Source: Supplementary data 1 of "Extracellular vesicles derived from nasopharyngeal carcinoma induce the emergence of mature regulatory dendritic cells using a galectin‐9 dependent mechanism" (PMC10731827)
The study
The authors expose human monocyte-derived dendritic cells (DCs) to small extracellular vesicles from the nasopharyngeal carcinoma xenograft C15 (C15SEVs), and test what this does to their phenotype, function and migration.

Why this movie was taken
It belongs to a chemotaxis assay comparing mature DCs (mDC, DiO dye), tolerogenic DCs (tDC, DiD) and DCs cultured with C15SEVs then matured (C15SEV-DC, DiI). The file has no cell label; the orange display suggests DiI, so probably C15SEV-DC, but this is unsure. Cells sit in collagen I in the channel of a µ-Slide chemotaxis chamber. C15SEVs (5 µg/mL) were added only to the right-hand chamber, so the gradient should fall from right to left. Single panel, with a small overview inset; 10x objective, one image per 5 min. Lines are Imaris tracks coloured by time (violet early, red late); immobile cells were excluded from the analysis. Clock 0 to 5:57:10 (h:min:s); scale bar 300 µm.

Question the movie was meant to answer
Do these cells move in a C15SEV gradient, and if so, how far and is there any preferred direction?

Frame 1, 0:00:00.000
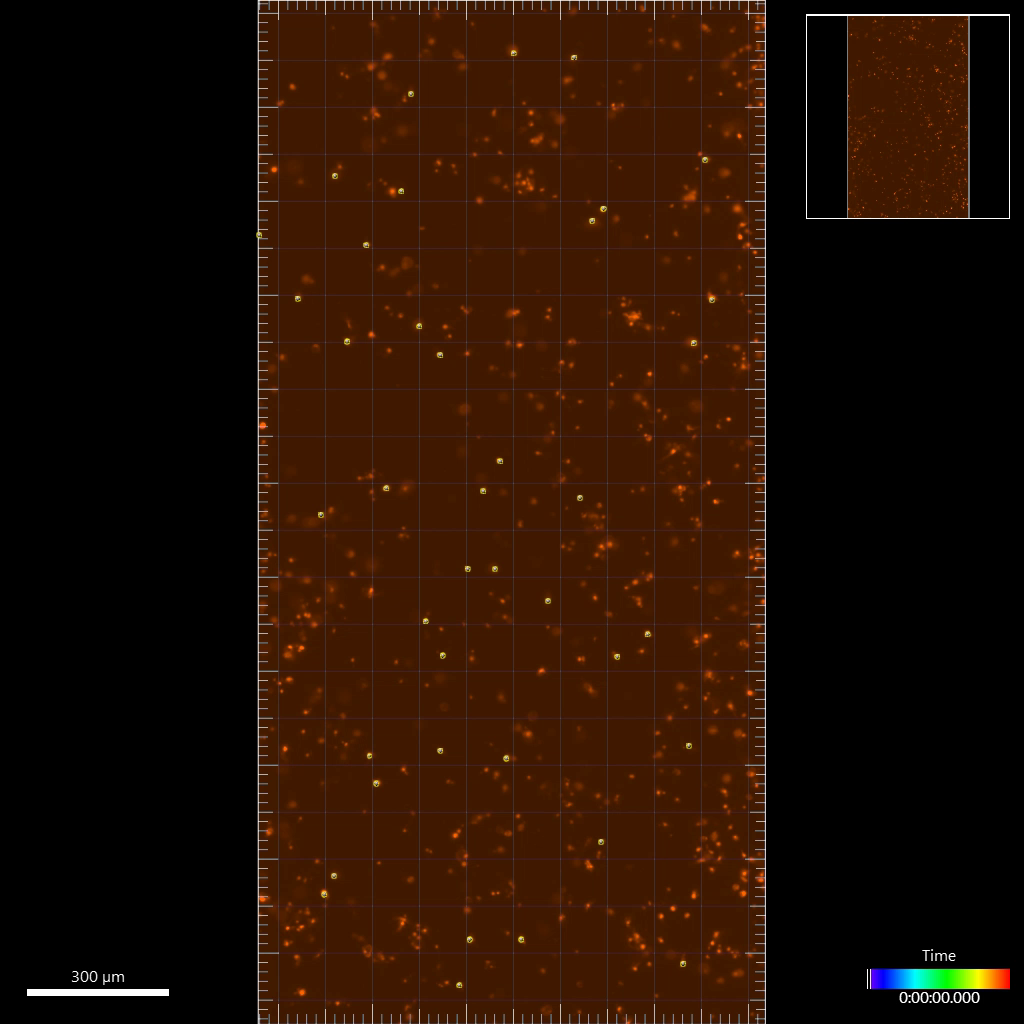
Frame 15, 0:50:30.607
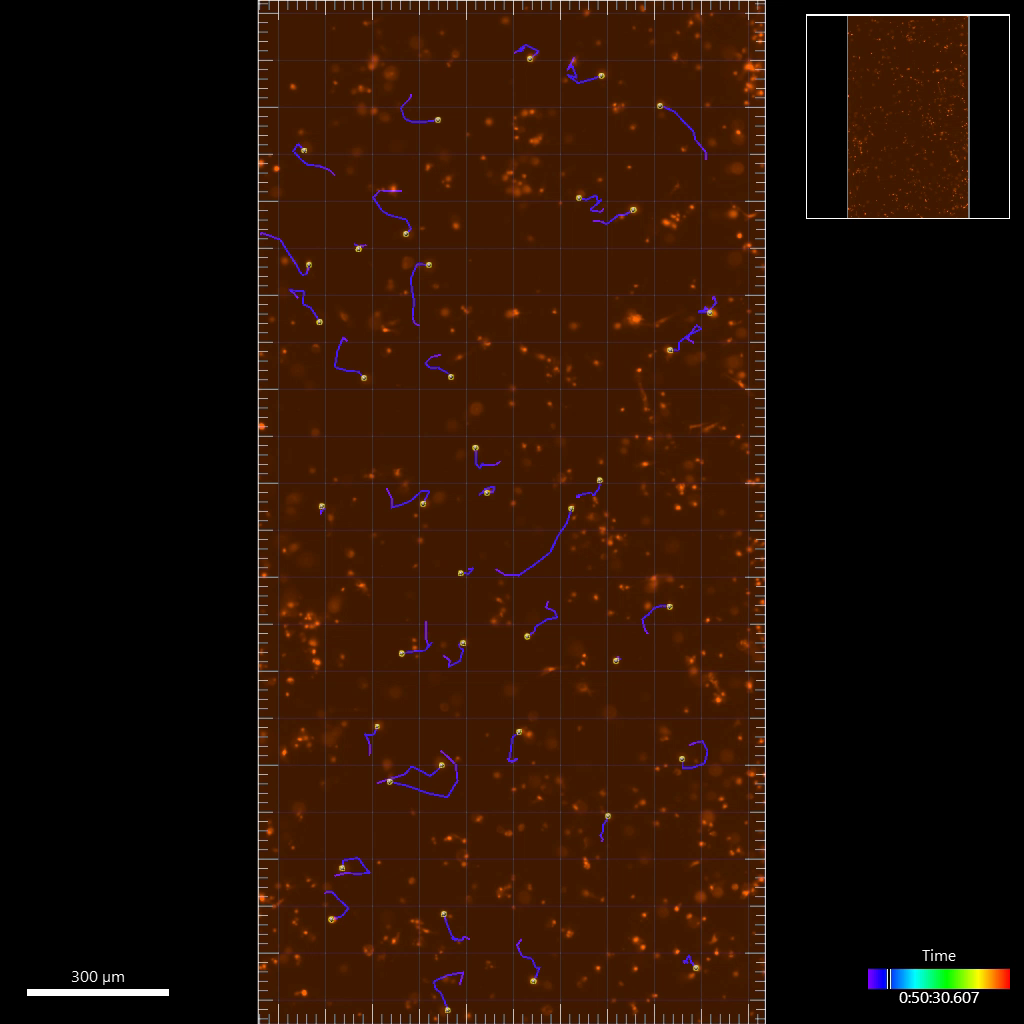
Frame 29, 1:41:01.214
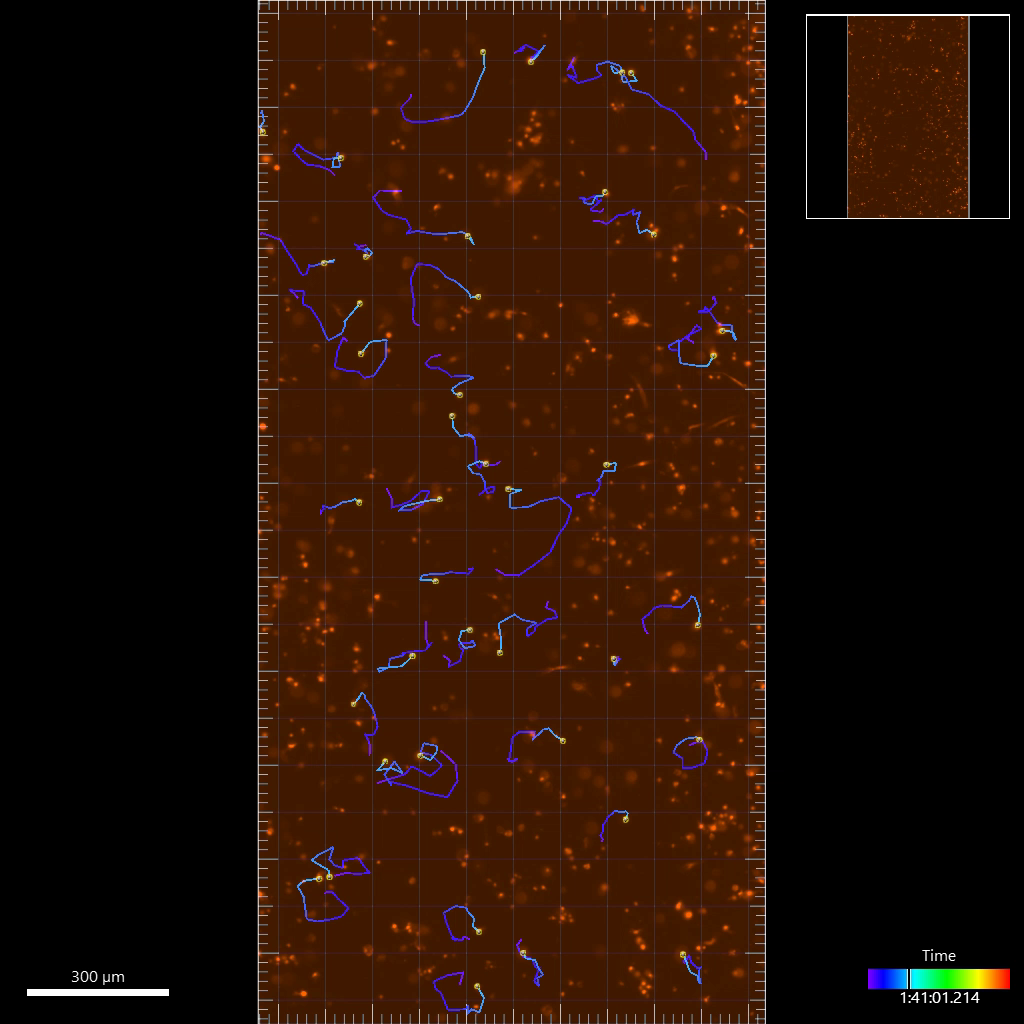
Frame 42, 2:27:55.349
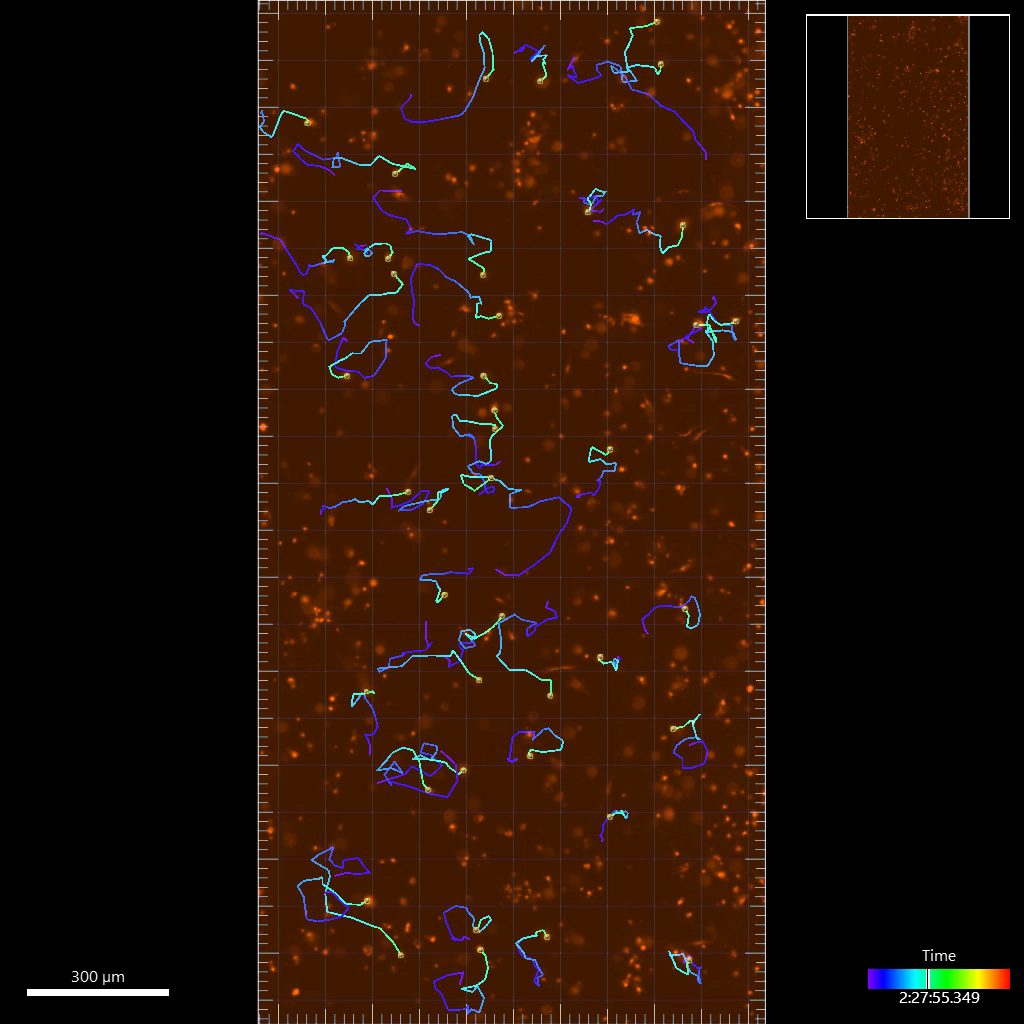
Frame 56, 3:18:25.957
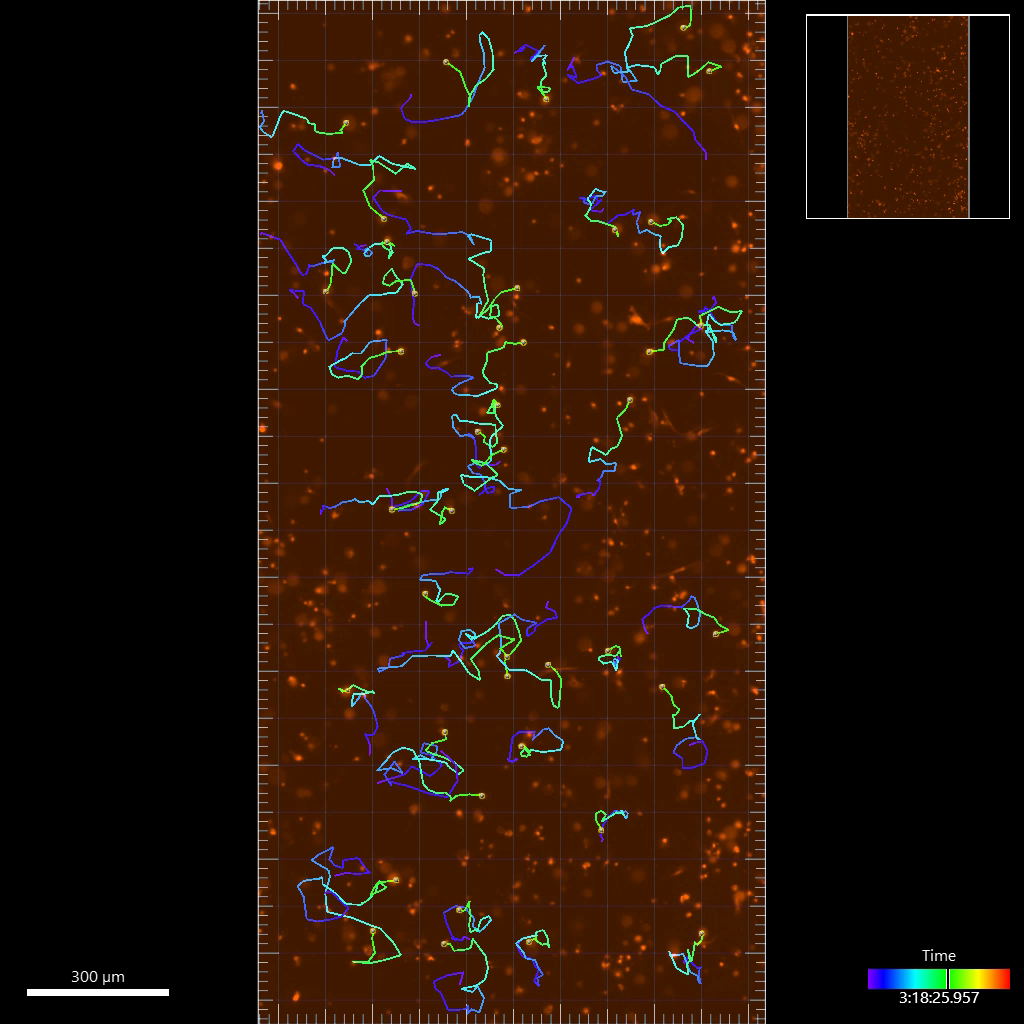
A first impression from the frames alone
One dendritic cell goes about 200 µm toward the source and then comes back along almost the same corridor. Frames: the cell moves inward until about frame 49 (roughly 200 µm by the scale bar), reverses, and is back at or beyond its starting side by frames 97-100. The return path lies almost on the outward path. A second tracked cell shuttles to and fro in the same narrow strip during the first two hours. Near the end, a lower-half source-side cell seems to lie along a route another cell took in the first hour. A memoryless random walk should rarely retrace a path this long. Established: leukocytes prefer paths of least resistance, and migrating cells can remodel matrix or leave membrane and adhesive material behind. Inference: cells may reuse a pore channel, a fibre bundle, or a track they made themselves. If so, gel structure or self-made trails, not the vesicles, would set many of the directions. A faint streak appears near this strip in some later frames, but I cannot tie it to the path. This is one clear example picked out by eye.

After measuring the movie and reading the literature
A dendritic cell's round trip, no retracing shown
One dendritic cell travels about 210 µm toward the vesicle source and comes back, but its return path mostly lies one to three cell widths from its outward path, and across the tracked cells old paths are not reused clearly more than random-walk simulations predict.

A dendritic cell that walks out through collagen and returns along its own track would suggest that the gel, or something it left behind, steers it. Collagen, depth and trails were not imaged, so that cause cannot be tested directly. What can be tested is whether this cell retraces, and whether tracked cells reuse paths more than chance.

The round trip is real. The cell moves 211 µm toward the source side by frame 49, reverses, and ends about 25 µm beyond its start. The stage does not drift measurably. Its tracked neighbour is about 75 µm away at the turn, but untracked fluorescent blobs lie close by, so an identity error cannot be fully excluded.

The retracing is not confirmed. The homeward path runs a median 20.6 µm from the outward one; 18% lies within 13 µm, about one cell width, and 82% within 30 µm. A synthetic retraced track scored 100% within 13 µm. The legs share a band and cross once; they do not share a path.

Nor is it clearly unusual. Of 38 track pieces, 2 make such an excursion and 1.28 are expected. Self-overlap and longest matched run lie inside ranges simulated by shuffling each cell's own steps and turns. Two results lean the other way. Direction-matched overlap is slightly high with fully shuffled turns (p=0.02-0.05 at 8-20 µm), but not when runs of four turns are kept together (p=0.12-0.18). And this cell's 30 µm band overlap is in the upper tail (P=0.01-0.03). The cell was picked by eye out of 38, and among simulated walks that also return, 43% do as well.

The second cell's loops are real with ordinary overlap. The late lower-half cell shares a short stretch with an early track, but cells do not reuse others' paths more than shifted tracks do. The streak is off the path.

In s009, probably mature DCs, 1 of 37 pieces makes such an excursion, 0.95 expected. Shared paths are fewer than in shifted tracks, unexplained; direction-matched overlap is high only at 8 µm, and not on the 14 longest tracks with the fairer null. In s006 cells hardly move.

The paper plots these tracks and reports that C15SEV-DCs lack straightforward trajectories; it does not examine retracing. Self-trail memory is published for epithelial cells; least-resistance guidance for leukocytes. Neither is needed here.

I conclude a chance excursion within a tortuous walk (about 80%). The data argue against strong reuse at cell-width scale; weak or broad guidance is untested.

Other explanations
1) Reuse of a self-made trail or collagen channel at cell-width scale (about 4%). For: established leukocyte preference for easy paths. Against: legs a median 20.6 µm apart, no population excess under the fairer null.
2) A loose band of easier matrix, tens of µm wide, confining this one cell (about 8%). For: 82% of the return within 30 µm, upper-tail band overlap. Against: selected by eye; long tracks as a group are not significant at 30 µm (aligned p=0.06, all p=0.11). Collagen not imaged.
3) Routes shared by different cells (about 3%). Against: cross-cell overlap within 13 µm 0.103 vs 0.115 in tracks shifted 30-60 µm (p=0.83), alignment 0.002 (p=0.49). In s009 it is below the shifted range (0.094 vs 0.131, 95% range 0.096-0.162), the opposite of sharing, unexplained and possibly due to how cells were chosen for tracking. Track fragments of one cell count as different cells here, which would if anything raise the observed overlap. A channel wider than the shifts would be missed.
4) Identity error at the turn (about 5%). For: untracked fluorescent blobs near the turn, frames 41-59; manual tracking. Against: smooth series of about 8-21 µm steps; nearest tracked partner cell about 75 µm away.
5) Stage drift: rejected, shifts at most 0.3 px.
6) Legs at different depths: untestable; would only weaken retracing.

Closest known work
PMC8257581 (opened by passages): MDCK epithelial cells on 1D/2D micropatterns leave footprints and turn back at the edge of visited territory. Same idea of retrieving their own path; differs in cell type, patterned 2D substrate and a direct conditioned-substrate test. Nothing is left as new here, because the excess is not shown.
PMC12307229 (opened by passages): DCs in collagen gels; leukocytes usually neither permanently remodel nor tightly adhere to their surroundings and follow the path of least resistance. Same cell class and gel; retracing not addressed in the passages read.
PMC9234131 (abstract opening only): gradients in 3D DC chambers are generally unmeasured.
PMC12716403 (abstract opening only): cancer cells build matrix microchannels; different cells.

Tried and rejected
Single-channel marker detection missed markers on yellow tracks; a first multi-template version and a first cross-cell test returned no output and were redone. The tracker yields 51 pieces here and 60 in s009, many of them fragments; the 38 and 37 are pieces, not proven separate cells. The named cell's track is unbroken over 50 points. Excess dye beside markers may be marker blur and is not used as evidence. The streak as a guide fibre was rejected: it is off the path.

